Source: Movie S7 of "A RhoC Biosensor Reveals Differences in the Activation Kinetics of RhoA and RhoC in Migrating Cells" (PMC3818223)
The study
The authors built a single-chain FRET biosensor for the GTPase RhoC and used it, with an existing RhoA biosensor, to relate where and when each GTPase is active to the movement of the cell edge in mouse embryonic fibroblasts (MEFs) on fibronectin-coated glass.

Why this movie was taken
It illustrates the image analysis. One MEF expressing the RhoC biosensor is shown in grey on black; the paper does not say whether the grey is raw fluorescence or the FRET/CFP ratio, so brightness should not be read as activity. Yellow boxes are computer-drawn sampling windows, 2.5 µm wide and 0.9 µm deep, placed at fixed distances from the edge. Green lines are edge velocity vectors. The small white numbers (2 and 59 in the frames seen) are not explained; they may be window numbers. Single panel, 40X, 2x2 binning, one frame every 10 s for 20 min. No scale bar or clock is visible. No drug treatment is mentioned.

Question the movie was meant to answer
How does the cell edge move over time, and how do the sampling windows and velocity vectors relate to it?

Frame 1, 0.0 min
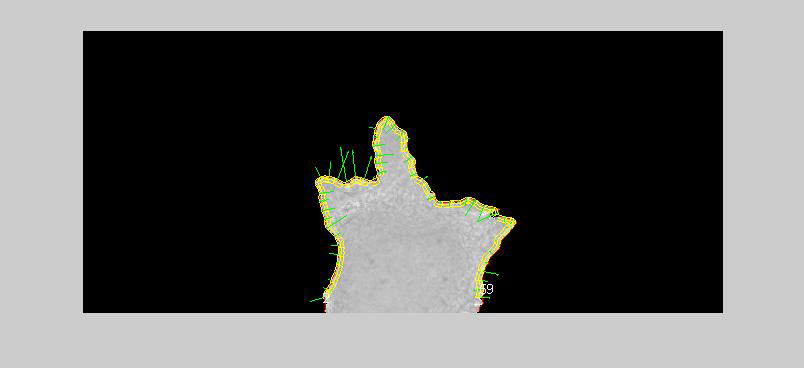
This is part of a mouse embryonic fibroblast on fibronectin; the rest lies outside the view. In fibroblasts generally, actin polymerizing against the membrane pushes the edge out, integrin adhesions hold the new ground, and myosin contraction or loss of adhesion lets the edge fall back. Rho GTPases tune this balance: RhoA and RhoC can act through formins, which build actin filaments, and through ROCK, which raises myosin contractility. The RhoC biosensor reports activation as a change in FRET, but grey level here cannot be read as activity. The sampling windows follow the edge so that activity at set depths can be matched to local movement.

The cell is already spread and irregular, with one narrow projection between two broader corners. Its edge is not acting as a unit. Between the projection and the corner on the side of label 2, long velocity vectors point outward, marking the fastest protrusion, probably a lamellipodium filling the notch. Close by, vectors point inward along the adjoining flank of the projection and the outer side of that corner, indicating retraction. The edge near the opposite corner also retracts. The smoothly concave sides below the corners move less, and are probably held under tension between adhesions. Later frames must show whether these movements persist.

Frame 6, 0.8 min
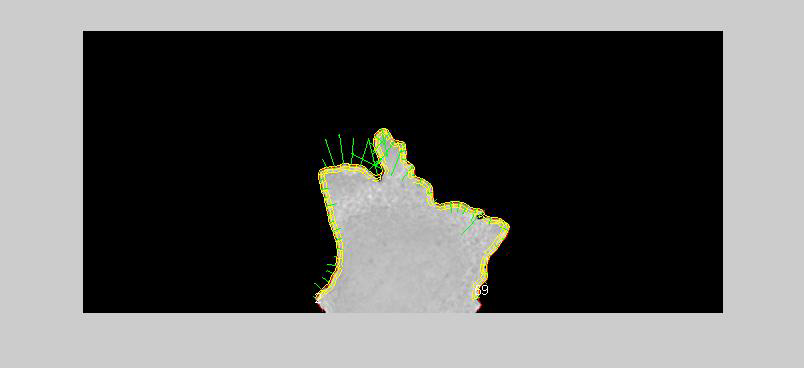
The fibroblast is shifting its leading effort from the narrow projection to the broad corner beside it. That corner's front advances throughout the 50 s, by a few micrometres judging from the window size, and its uneven margin becomes a smooth, slightly convex arc. This supports a lamellipodium, where branched actin, probably built by Arp2/3, pushes a wide stretch of membrane at once. It is not filling the notch as I suggested: the base of the projection lags, leaving a cleft, where crossed vectors are unreliable measures of movement.

Meanwhile the projection's tip, nearly still at first, shortens steadily, and the opposite corner draws back slightly. Actin assembly has probably slowed there or adhesion weakened, letting myosin tension and membrane tension pull them in. Near label 2, the edge creeps outward. Neighbouring regions moving oppositely point to local control, although a tension link between them is possible; these frames cannot show what RhoC contributes.

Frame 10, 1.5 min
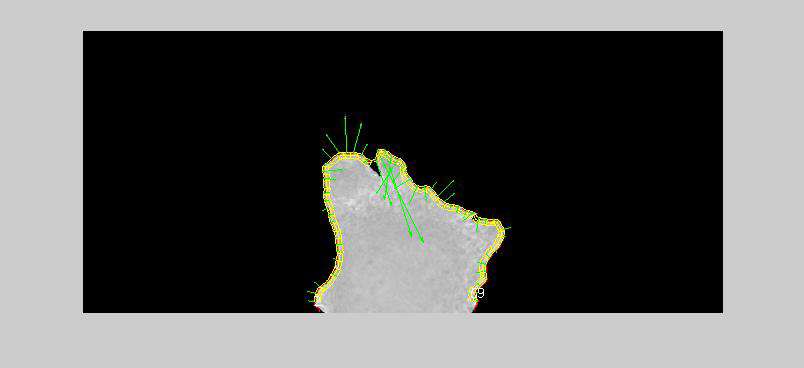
The fibroblast keeps extending its broad corner while dismantling the projection beside it, so the two now reach almost equally far. The corner's front moves out at a fairly steady rate, consistent with continued actin assembly behind the membrane. Its outer flank draws in slightly, however, turning the flat front into a narrower, rounded lobe; protrusion has probably become confined to its tip. The projection shortens throughout and fastest in the last 10 s, suggesting that weakening adhesions are giving way to contractile or membrane tension, though adhesions are not visible.

The cleft between them is now narrowing, and its base has begun to fill, so my first idea that the notch would fill was partly right. The outline jumps across the cleft's mouth, so the longest inward vectors nearby probably overstate retraction.

On the projection's other side, the sharp step toward the opposite corner fills outward as neighbouring edge withdraws, straightening that margin. That could reflect local protrusion or tension smoothing the edge.

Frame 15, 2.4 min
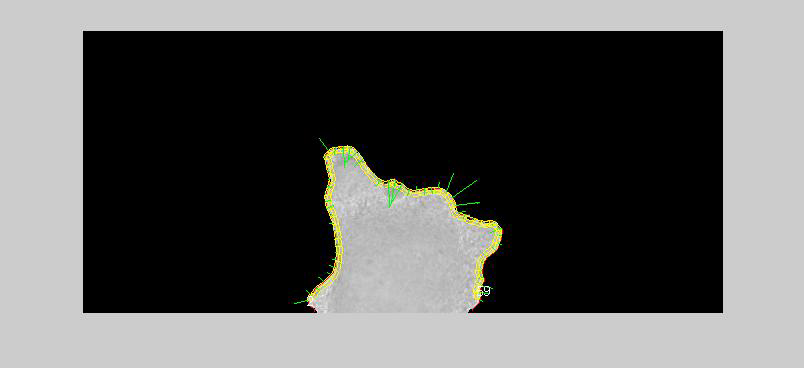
The fibroblast is moving its protrusive effort again, from the broad corner to a new bulge between the old projection and the opposite corner. The corner's front slows over about 30 s and nearly stops; its inner flank draws back, leaving a narrower lobe, and vectors at its tip finally turn inward. Branched actin assembly has probably dropped there, or adhesions failed to anchor the new edge, so actin flow and tension now match or exceed the push.

The projection collapses quickly at first, then more slowly, to a small bump. The slowdown fits falling membrane curvature and tension as it shortens, or remaining adhesions resisting. The cleft vanished mainly because the projection sank to its base, so I overstated filling.

The bulge advances over much of the interval and ends with the longest outward vectors, which favours local protrusion over passive smoothing. The corner near label 2 keeps creeping out. Freed actin or relaxed tension could link these changes, but that is a guess.

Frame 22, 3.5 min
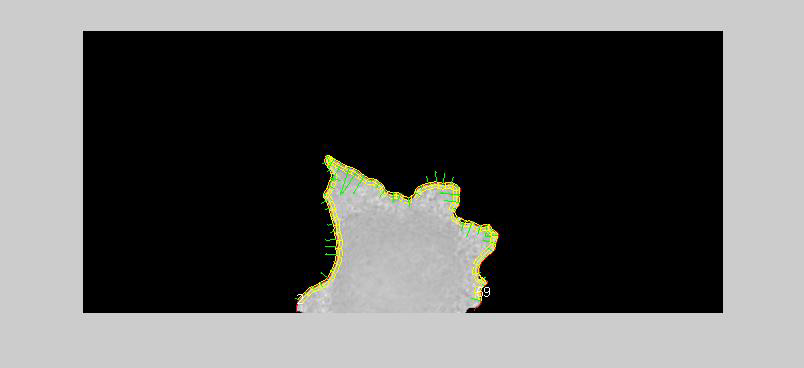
The fibroblast is now withdrawing its former leading corner while building the new bulge into a distinct rounded lobe. The corner's inner margin sinks progressively, but its outermost point falls back only a little, leaving a sharp spike. Probably an adhesion or stiff actin bundle holds that point while contractile or membrane tension clears the unsupported lamella beside it.

The last of the old projection also flattens into a shallow hollow, so its earlier slowdown was only a pause. The bulge first extends toward the opposite corner, then turns mainly forward, suggesting that actin assembly relocates along its margin. The corner near label 2 keeps spreading outward, with net gain over the minute, so it is a slower, more persistent protrusion.

Late in the interval, vectors on both sides of the cell shift together sideways, then reverse; this probably reflects small image shifts, so the current flank vectors are weak evidence of protrusion or retraction.

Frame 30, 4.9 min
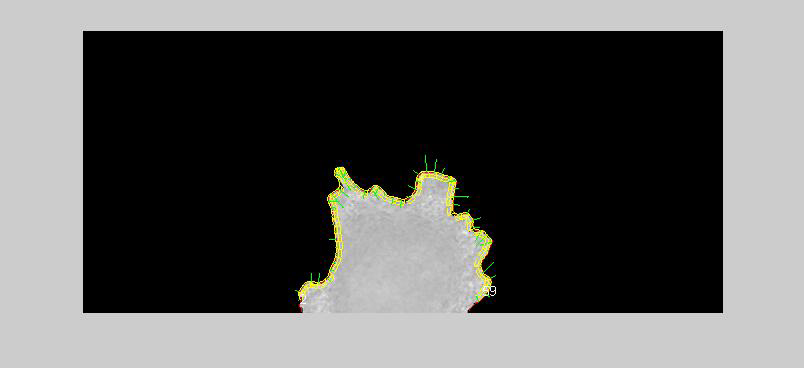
The fibroblast is stripping its former leading corner down to a thin spike while protrusion spreads along the side toward the opposite corner. The corner's inner margin draws back first, while its tip creeps inward slowly; the tip then slips about twice as fast after about 4.4 min. This fits the partly anchored point I suggested, with its adhesion probably sliding or peeling under tension. A small bump left on the withdrawing margin may mark another resistant site.

The bulge's front keeps advancing, consistent with sustained actin assembly there. Its outer flank caves in, then pushes out again, giving a squarer lobe, so control varies over a few micrometres and tens of seconds. A small knob grows between this lobe and the opposite corner; that corner's tip recedes, but the hollow below it, near label 59, pushes outward.

The corner near label 2 bulges forward, then slows, while its outer side draws in slightly: its protrusion has turned rather than simply spread outward.

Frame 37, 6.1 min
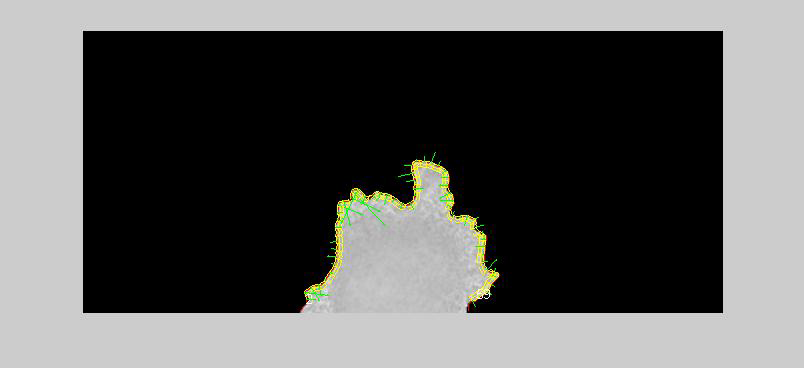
The fibroblast reels in the last of its old leading corner while sending the new lobe farther forward. The spike's tip slides inward fairly steadily, leaving a low bump by 6.1 min. That fits an attachment slipping or peeling gradually under tension better than one sudden release. The longest inward vectors there probably overstate speed, because the outline is folding up as the spike disappears.

The lobe advances slowly at first, then faster from about 5.4 min. Its outer flank withdraws while its inner flank pushes toward the old corner, so the lobe tilts as it lengthens. Actin assembly has probably shifted along its margin again, opposite to the lobe's earlier spread.

On the side toward 59 the opposite corner sinks while the hollow below it fills, leaving a nearly straight edge. The knob between that corner and the lobe persists and edges outward, and a pointed tip extends near 59. The corner near label 2, earlier a persistent protrusion, reverses: its rounded front narrows and draws back, so its actin push or adhesion has probably weakened.

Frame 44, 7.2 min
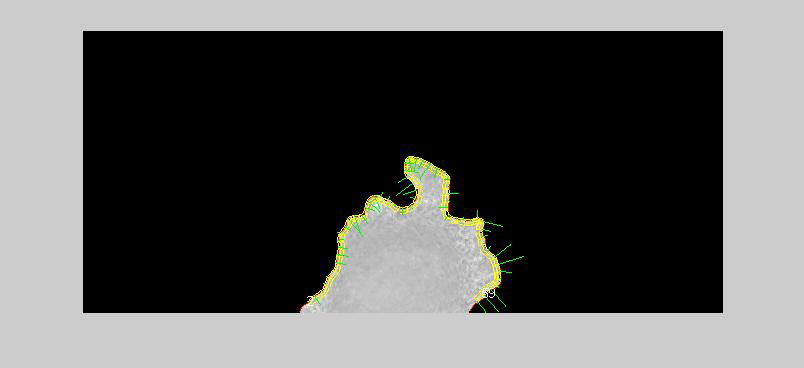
The fibroblast is turning its lobe toward the old leading corner while a second protrusion spreads near label 59. The lobe's inner front corner extends sideways, mainly between 6.2 and 6.7 min, then stalls. The flank beneath it does not keep pace, so the lobe becomes a hook; actin assembly is probably confined to that one corner. From about 6.9 min the outer part of the front draws back, and inward vectors then spread along the tip, suggesting that tension and actin flow now exceed the push.

The pointed tip near 59 broadens into a rounded bulge as the edge above it advances, consistent with local branched actin widening a narrow protrusion. The original opposite corner is now gone into this side, and the knob beside the lobe has grown into the sharp side corner in its place.

The opposite flank contracts. The corner near label 2 collapses by about 6.7 min into a nearly straight margin, probably taut once its adhesion gave way. The spike's remnant sinks into the small bump beside it on the old leading corner's margin. That bump's brief outward push fades, so the site may be partly held but is not sustaining protrusion.

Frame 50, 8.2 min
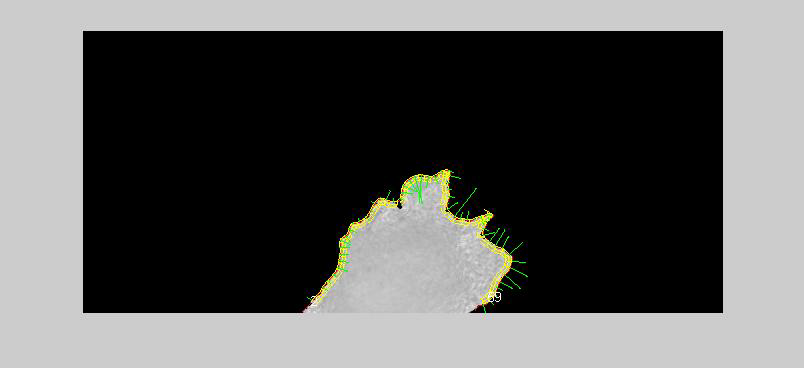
The fibroblast is pulling its hooked lobe down into a short, broad stump while keeping its main outward push on the bulge near label 59. The hook's inner tip draws back steadily and then rounds off, but the flank beneath it advances toward the bump on the old corner's margin. By 8.1 min the bay has closed to a small gap. The flank has therefore caught up after lagging earlier, probably because actin assembly moved from the hook's tip to its side. The outline cuts across the narrowing gap, so the long, crossed vectors there are unreliable.

The lobe's outer front corner hardly retreats and is left as a point, much like the earlier anchored spike, so an adhesion or actin bundle may hold it. The side corner that grew from the knob also sharpens, but by extending outward by about a window's width while the edge below it stays hollow.

The bulge advances throughout, becoming more angular, and the edge near 59 follows, consistent with sustained branched actin assembly. The flank toward label 2 moves little, apart from slight withdrawal of the old corner's margin.

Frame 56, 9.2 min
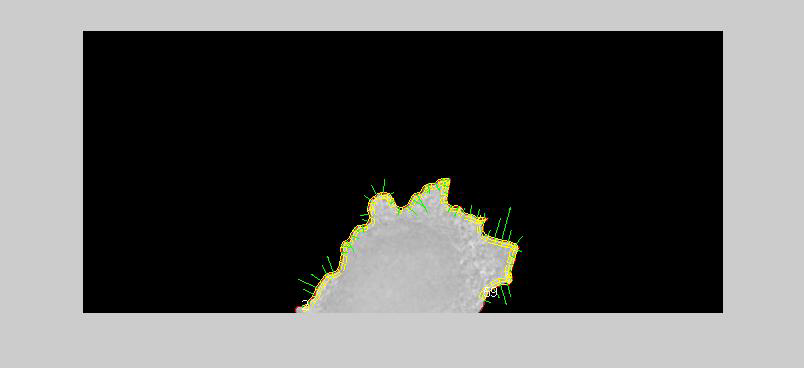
The fibroblast is dismantling its lobe from one side while restarting protrusion at sites that had been retreating. The lobe's inner front withdraws throughout, but its outer point drops only slightly, leaving a slanted spike. This repeats the pattern of the old leading corner, so an adhesion or stiff actin bundle again probably holds the point as tension clears the lamella beside it. The last gap beside the lobe disappears around 8.6 min; the long outward vector there probably reflects the outline jumping.

From about 8.7 min the bump left on the old corner's margin pushes out as a rounded knob, and the flank near label 2 bulges outward from about 8.6 min. A site that only held on during the retraction has therefore become active again, probably because actin assembly has resumed there and on the flank.

The hollow between the lobe and the side corner also fills as that corner's tip blunts. The bulge near 59 keeps advancing but squares off, while the edge beside 59 draws in slightly, so its push is probably confined to the front.

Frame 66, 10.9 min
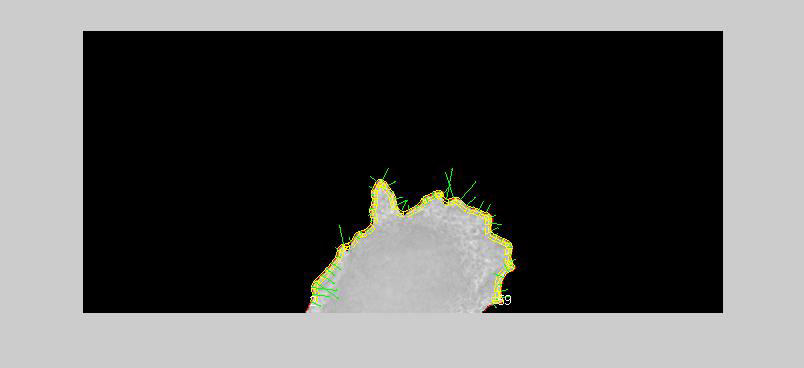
The fibroblast is joining its separate protrusions on the lobe's outer side into a broader front, while the knob on the old corner's margin becomes a finger. The knob lengthens fairly steadily and narrows to a point by about 10.4 min, so actin assembly is probably concentrated at its tip. The renewed push there has now clearly lasted.

The lobe's spike sinks gradually and is nearly gone by 10.9 min. Its attachment has probably slipped or peeled, but the edge between it and the side corner also advances, mainly after 9.7 min, so the spike is partly absorbed by new lamella.

The bulge near 59 loses its lead: its front stalls and then draws back. The edge closer to 59 first fills outward, then hollows above the label from about 10.6 min as inward vectors appear. The flank near label 2 bulges into a corner by 10.1 min, then retracts into a slope. Its protrusion lasted under two minutes, perhaps because adhesions failed to secure it against tension.

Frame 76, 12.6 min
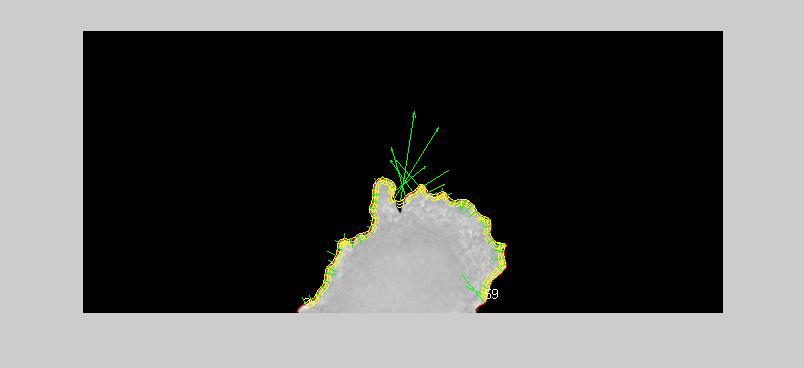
The fibroblast is fusing its front into one continuous lamella and then steering its inner end toward the finger, while the side near 59 withdraws. By about 11.8 min the last trace of the spike is gone and the front is a smooth arc, mainly because its dips fill, which fits branched actin spreading along the margin. From about 12.1 min the front's inner corner pushes toward the finger as the front becomes scalloped again.

The finger has stopped lengthening. Its tip rounds and widens toward the lobe, so actin assembly has probably shifted from the point to its inner side. Together these movements narrow the bay to a cleft; the outline now bridges it, so the longest outward vectors there are unreliable.

The bulge and the edge beside 59 draw back progressively, suggesting that tension now outpaces the push. Toward label 2, a small point shoots out at about 11.9 min and is lost within 30 s as the flank hollows, probably for lack of lasting adhesion, while the edge at label 2 spreads slightly outward.

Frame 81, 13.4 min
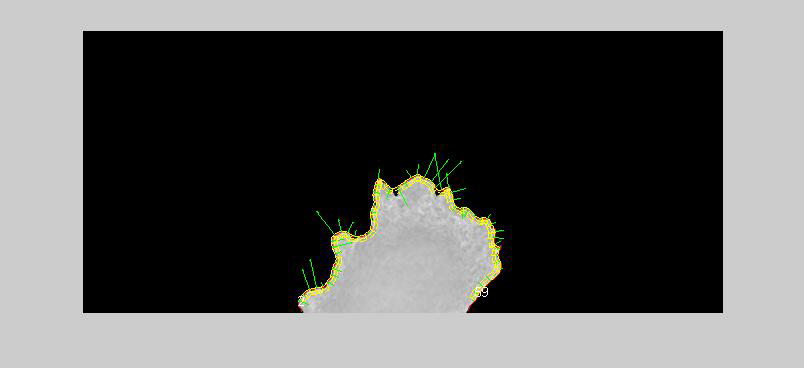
The fibroblast is merging its finger with the main front while opening two new sites of protrusion on the flank toward label 2. The cleft beside the finger shrinks progressively from 12.8 min to a small gap, as the front's inner corner advances and the finger's tip stays put. The front's advance is real, with actin assembly probably strongest on that side, but whether its lamella has joined the finger or only meets it in a thin sheet cannot be told. The finger's rounded tip narrows to a point as its inner shoulder joins the new edge. Further along, a small knob rises by 13.3 min, leaving a second notch where the crossed vectors are unreliable.

On the flank, the shoulder below the finger pushes out into a rounded knob, and the edge at label 2 advances, both mainly after 12.9 min. The stretch between them draws inward, so pushing and pulling again alternate over a few micrometres, perhaps with tension spanning the two sites.

The side near 59 continues its slow withdrawal, smoothing the bulge, so the cell's gain is shifting away from that side.

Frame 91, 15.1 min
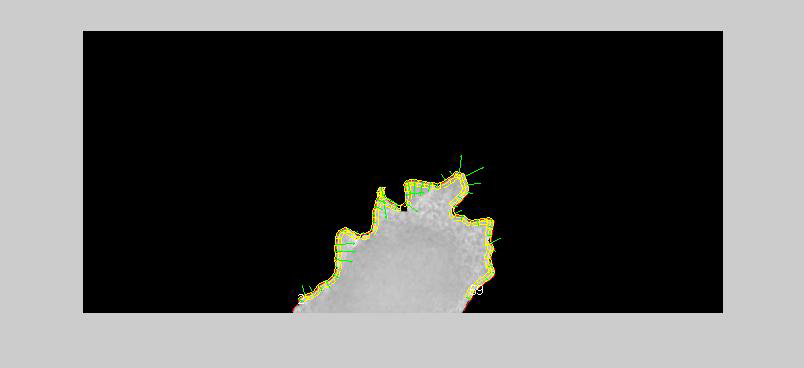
The fibroblast is losing its join between finger and front while sending the front's other end out as a hook. The gap at the cleft's mouth closes by about 13.9 min, but from 13.8 min a new slit opens behind it, at the depth of the former cleft floor. The slit enlarges, then breaks through to the outside by about 14.8 min, leaving a deep notch. The bridge was probably too thin or poorly attached to withstand tension, though a very dim sheet could also be outlined as a gap. The finger thins, and its tip drops over the last 40 s.

The knob on the front's outer side keeps extending, fastest after about 13.9 min, suggesting actin assembly has moved to that corner. The edge beneath it lags, creating a bay, while the front's middle flattens and slips back. The side corner sharpens.

The two new flank sites part ways. The knob at label 2 collapses into a slope by 14.6 min, probably because contraction overtook a weakly anchored protrusion. The shoulder's outer side draws in slightly, but its tip holds almost still, so it may be better anchored.

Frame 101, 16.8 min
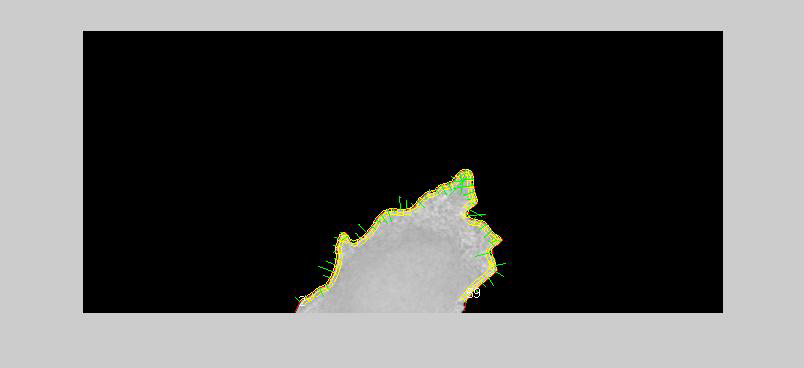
The fibroblast is clearing its finger and the inner part of its front, leaving the hook at the outer end as its foremost point. The finger shortens steadily while the front's inner corner sinks, fastest up to about 16.3 min. The notch's floor barely moves, so the notch disappears because both walls collapse. Contraction and membrane tension have probably overtaken actin assembly there; a speck briefly left beyond the finger's tip could be a retraction remnant. The long crossed vectors beside these folding points are unreliable.

The hook lengthens slightly and widens outward until about 16.3 min, then stalls, with its tip turning back by 16.8 min. The bay beneath it narrows to a slit and becomes shallow, so the lagging edge has probably caught up as it did beside the earlier hooked lobe.

The side corner blunts while a point grows just below it, where the old bulge's upper edge had been. Toward label 2, the shoulder shrinks to a small spike, and the edge at the label advances until about 16.3 min, then withdraws: another brief, poorly held protrusion.

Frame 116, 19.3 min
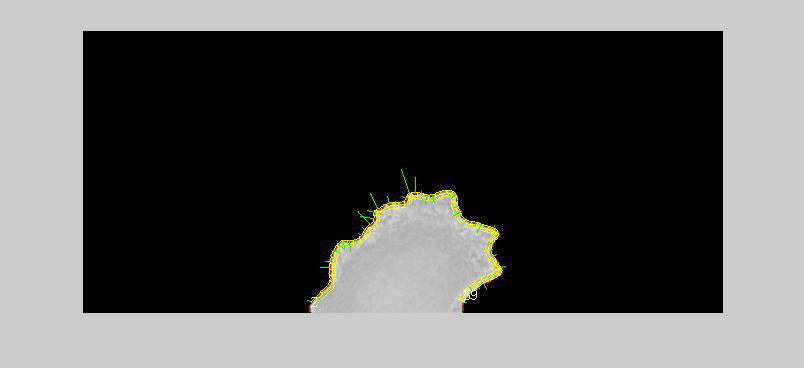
The fibroblast is withdrawing its hook, by roughly 6 µm, while moving its protrusive effort to the middle of the front, which becomes broad and scalloped. The hook shortens fairly steadily to a blunt corner. The slit beneath it disappears by 17.6 min, mainly because the overhanging flank falls back, so the lagging edge did less of the catching up than I suggested. The new pushes do not repay this loss: the cell's visible area falls by about 5%.

The front's inner shoulder pushes out first and forms a rounded bulge by about 18.2 min. Outward vectors then spread along its inner face, and from 18.8 min the dip toward the hook fills, ending with the longest vectors there. Actin assembly has probably travelled along the margin in short bursts.

On the flank, a small point appears by about 17.5 min but merges into an advancing edge instead of collapsing, leaving the old spike as a blunt shoulder. The edge at label 2 meanwhile draws in until about 18.5 min, probably under tension. On the side toward 59, the recent point blunts without moving far, while the corner nearer 59 sharpens outward by about a window's width until 18.8 min. RhoC's part remains unreadable here.

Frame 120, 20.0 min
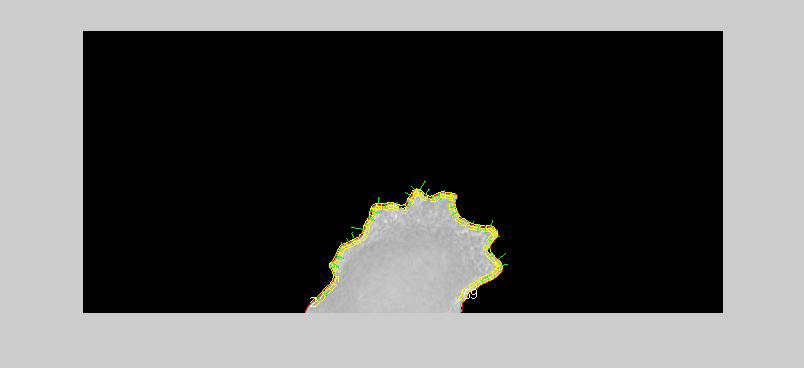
The fibroblast ends the recording with its forward push stalled and protrusion turned sideways, toward label 2. The front's inner corner pushes outward from 19.5 to 19.8 min, then slows, making a squarer corner; actin assembly has probably moved round to that face. The bump beside it narrows to a point as its inner side draws back and the notch between them deepens, so the broad front was only partly consolidated.

On the flank, the blunt shoulder caves in above and below one site, mostly around 19.7 min, leaving a small point. As with earlier spikes, an adhesion or actin bundle probably holds it against tension. Only the lowest edge, just below label 2, slides slightly outward; at the label the earlier withdrawal has simply stopped. The two points on the side toward 59 hardly move.

Over 20 minutes the cell lost about 30% of its visible area. Local pushes were usually reversed within minutes, with many shifts of the active site, and retraction outweighed them. Windows and vectors track this well except at folds and closing notches. RhoC's role cannot be judged from these frames.

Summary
A fibroblast moves its edge by balancing actin polymerization, which pushes the membrane outward, against contraction, actin flow and membrane tension, which pull it back. Adhesions decide which gains hold. Rho GTPases tune this balance: in other motile fibroblasts RhoA, Rac1 and Cdc42 are all active at the leading edge and fluctuate within a minute and over micrometres (PMC4766498). The grey level here does not report RhoC activity.

This cell kept redistributing its protrusions while retracting overall. At 0 min it had a narrow projection between two broad corners. By 2.4 min the projection had nearly collapsed, and protrusion passed from one corner to a new lobe. The old corner shrank to a spike by 3.5 min and was largely gone by 6.1 min. The lobe hooked sideways by 7.2 min and then shrank, while a bulge near 59 led at 8.2 min. Separate protrusions formed a broad front by about 11.8 min. A finger, risen from a bump left on the old corner's margin, joined it only briefly near 13.4 min, and another hook was withdrawn by 19.3 min. The cell's visible area fell by about a fifth in the first 7 min, held roughly level until about 14 min, then fell again, ending about 30% smaller; its foremost point ended roughly 20 µm farther back. The central body's margin shifted much less, so the loss was probably mostly of peripheral lamella.

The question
The movie answers this partly. The edge moves as local pushes and retractions. Over 30 s about half of it moved inward and a third outward, and just over half of the area gained in a minute was lost within the next three. The windows follow the outline, but their spacing shrinks by about a third as the visible edge shortens, while the end labels stay 2 and 59. They therefore seem to mark constant fractions of the edge rather than fixed places, and 2.5 µm can only be a nominal width. The vectors generally match the next movement: inward ones precede the withdrawal of the corner at 3.5 min, and outward ones at 8.2 min accompany the bulge near 59. They fail at folds and closing notches, where they cross or lengthen (0.8, 6.1 and 12.6 min), and small image shifts add error (about 3.5 min). Absolute speeds are uncertain without a scale for vector length, and RhoC's relation to movement is not shown.

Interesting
First, retracting lamella repeatedly left pointed remnants (3.5, 9.2 and 20 min), and one small remnant later regrew as the finger (8.7 to 10.4 min). Adhesions or stiff actin bundles may pin these sites. I am moderately confident of the pattern, less of the cause. Imaging paxillin and actin by TIRF, then cutting individual points by laser, would test it.

Second, protrusion often appeared beside a region that was retreating (2.4, 13.4 and 19.3 min), but chance could explain it. Along the edge, points within about 10 µm mostly moved together, and opposite motion at about twice that distance was weak. Neighbours may still compete for actin or be coupled by membrane tension; confidence is low. Cross-correlating edge velocities across many cells against shuffled data would test the link; local optogenetic Rac activation with a tension probe would test the mechanism.

Third, lobes grew sideways into hooks as the flank beneath lagged (7.2 and 15.1 min). Actin assembly may be confined to one corner while adhesion or contraction restrains the flank. The shape is clear, the mechanism a guess. Imaging Arp2/3 and myosin II during hook formation, then inhibiting each, would help.

